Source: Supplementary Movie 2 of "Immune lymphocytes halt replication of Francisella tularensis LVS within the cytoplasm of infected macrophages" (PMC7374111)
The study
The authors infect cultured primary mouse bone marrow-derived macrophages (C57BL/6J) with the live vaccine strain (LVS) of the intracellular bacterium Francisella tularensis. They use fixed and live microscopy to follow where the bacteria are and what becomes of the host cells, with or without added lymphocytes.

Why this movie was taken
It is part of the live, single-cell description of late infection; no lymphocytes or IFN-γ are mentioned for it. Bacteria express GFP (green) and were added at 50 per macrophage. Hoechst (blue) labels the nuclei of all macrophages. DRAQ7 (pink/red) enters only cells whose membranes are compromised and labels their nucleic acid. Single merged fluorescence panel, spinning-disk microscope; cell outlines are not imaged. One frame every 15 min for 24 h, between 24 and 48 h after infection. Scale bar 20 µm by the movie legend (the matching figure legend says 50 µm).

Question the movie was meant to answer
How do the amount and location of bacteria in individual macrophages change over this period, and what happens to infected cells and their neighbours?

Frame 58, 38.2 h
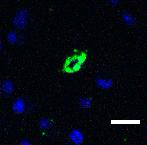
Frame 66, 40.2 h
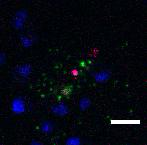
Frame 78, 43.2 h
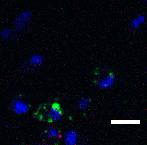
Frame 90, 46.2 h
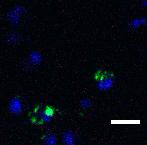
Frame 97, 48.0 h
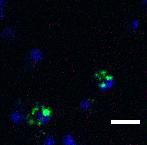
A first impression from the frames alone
Recipients lose the dead host's DRAQ7-positive nucleic acid while bacterial GFP persists or rises. DRAQ7-positive pieces beside the recipients vanish at different times: by about 41.2 h (lower-left), 43.2 h (right-hand) and 44.0 h (lower). GFP beside the lower-left nucleus persists to 48 h, and GFP beside the right-hand nucleus rises. Inference: host corpse material is degraded while bacteria in the same cell escape or resist that compartment, so efferocytosis may sort cargo into different fates. Debris moving out of focus, DRAQ7 loss or detachment are alternatives.

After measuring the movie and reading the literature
Dead-cell stain vanishes; bacteria remain in two neighbours
After one infected macrophage bursts, stained pieces beside three neighbours disappear within about half an hour to three and a half hours while bacteria stay or increase in two of the three, but the movie cannot show whether the pieces were eaten, digested, faded or simply moved out of view.

What cannot be tested comes first. The movie has no cell outline, no depth series and no lysosome marker, so whether any dead-cell piece was ever inside a neighbour is unknown. Digestion and cargo sorting are therefore untested.

What is seen is one death. When the LVS-filled macrophage breaks up at about 40 h, DRAQ7-stained fragments and many green bacteria land beside three neighbours. Red falls to background beside 3 of 3, by frame 70 (lower-left), 78 (right-hand) and 81 (lower), from peaks well above the noise floor. Green persists in 2 of 3: roughly level in the lower-left cell and several-fold higher in the right-hand cell. The lower cell shows no sustained gain.

The loss is uneven. The right and lower pieces rebound and then drop out abruptly. The right piece is 14 µm from the nucleus when last seen. The lower-left mass loses 85% of its red in 45 minutes through a faint broad cloud. This fits debris leaving the imaged plane, dispersing or detaching, at about even odds.

Several measurements count against that reading. Red in the right piece does not follow the brightness of that cell's nucleus, which stays bright for two hours after the red has gone. No piece reappears in frames 81-97. The smaller spots do not clearly broaden. In Movie 1, filmed the same way, both larger red bodies also dim strongly while green is maintained. Dye loss or digestion therefore remains open. Movie 1 also limits both: the second body is still visible at the end, after 8.25 h, and another red body brightens threefold. Movie 3 cannot test it.

Green in the right-hand cell begins to climb as its nucleus brightens, so focus or shape contributes to the onset. It then triples while the nucleus dims slightly, with an apparent doubling time of 2.6 h, so growth in that one cell is likely, though further uptake is not excluded.

The source paper states that neighbours take up released LVS and leaves open whether it was packaged. Fig. 3C shows red and then no red while green remains, without comment. Figure 2 and Supplementary Figures 2-4 do not follow corpse DNA. The nearest opened paper shows F. tularensis escaping efferosomes after macrophages eat infected neutrophils, whose remnants persist at 15-24 h.

Verdict: a real description, overextended from two recipients to three, with an untested mechanism. Depth series with membrane and lysosome markers would decide it.

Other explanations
1. Corpse DNA digested in recipients while bacteria escape (the reader's inference), about 20%. For: pieces lie 5-10 µm from nuclei most of the time; red also declines by roughly 75-85% in Movie 1 with GFP sustained; Francisella escapes efferosomes elsewhere. Against: 85% lost in 45 min in one case, rebounds, one-frame endings, no sign of uptake. In the right cell red and GFP occupy different sites, so sorting from one compartment is not shown; the lower recipient has no lasting GFP, so it cannot show two cargo fates.
2. DRAQ7 dissociation, quenching or bleaching with DNA present, about 20%. For: gradual dimming of both larger Movie 1 bodies. Against: rebounds and abrupt ends in Movie 2. The pieces' own Hoechst is too weak and colour-bled to decide.
3. Image artefact (compression, colour bleed), about 3% for the loss itself. Against: peaks of 67-212 before loss versus a floor of 7-12, maximum 20. It does explain the red speckle around bright GFP after frame 70.
The remaining probability is for mixed causes in different pieces.
4. For the right-cell GFP rise only: focus alone, about 15%. Onset fits; the later tripling does not.

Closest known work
Nearest opened: PMC12443744 (passages). Human macrophages engulf F. tularensis-infected neutrophils; bacteria escape swollen efferosomes in 2-6 h and replicate. Same: separate fates of bacteria and host corpse. Differs: neutrophil donors, human cells, and remnants still present at 15-24 h. Left as new if proven: fast loss of nuclear DNA from LVS-killed macrophages, which is not shown here.
PMC6499538 (opened, passages): bacteria and donor cytosol share one double-membrane vacuole and bacteria escape. Differs: live donors, no nuclear debris.
PMC4786427 (opened, few passages; abstract): trogocytosis-linked transfer. Differs: live donors.
PMC5319838 (opened, passages): DRAQ7 live imaging of tuberculosis-infected macrophages that die and are eaten. Differs: other bacterium; passages read do not follow DRAQ7 loss in eaters.
PMC3596287 (not opened; abstract): DNase II in digestion of engulfed nuclei, so degradation itself would be expected.

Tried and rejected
My first draft said Movie 1 shows the reverse; following the bodies with a wide aperture shows strong dimming with sustained GFP, so this was corrected to a partial repeat. It also claimed one body visible for 11 h; identity across frames 73-75 is uncertain, so only 8.25 h for the second body is kept. Whole-cell refocusing as the cause of the right-hand red loss: not supported (Spearman 0.09). Sideways movement within the field: no red objects in frames 81-97. Field drift and leaving the frame: rejected, the lower piece was last seen about 12 px inside the edge. Duplicate frames: none. Automatic linking of the lower-left red drifted after frame 70, so a fixed wide aperture was used. Hoechst of the pieces: abandoned because of colour bleed.

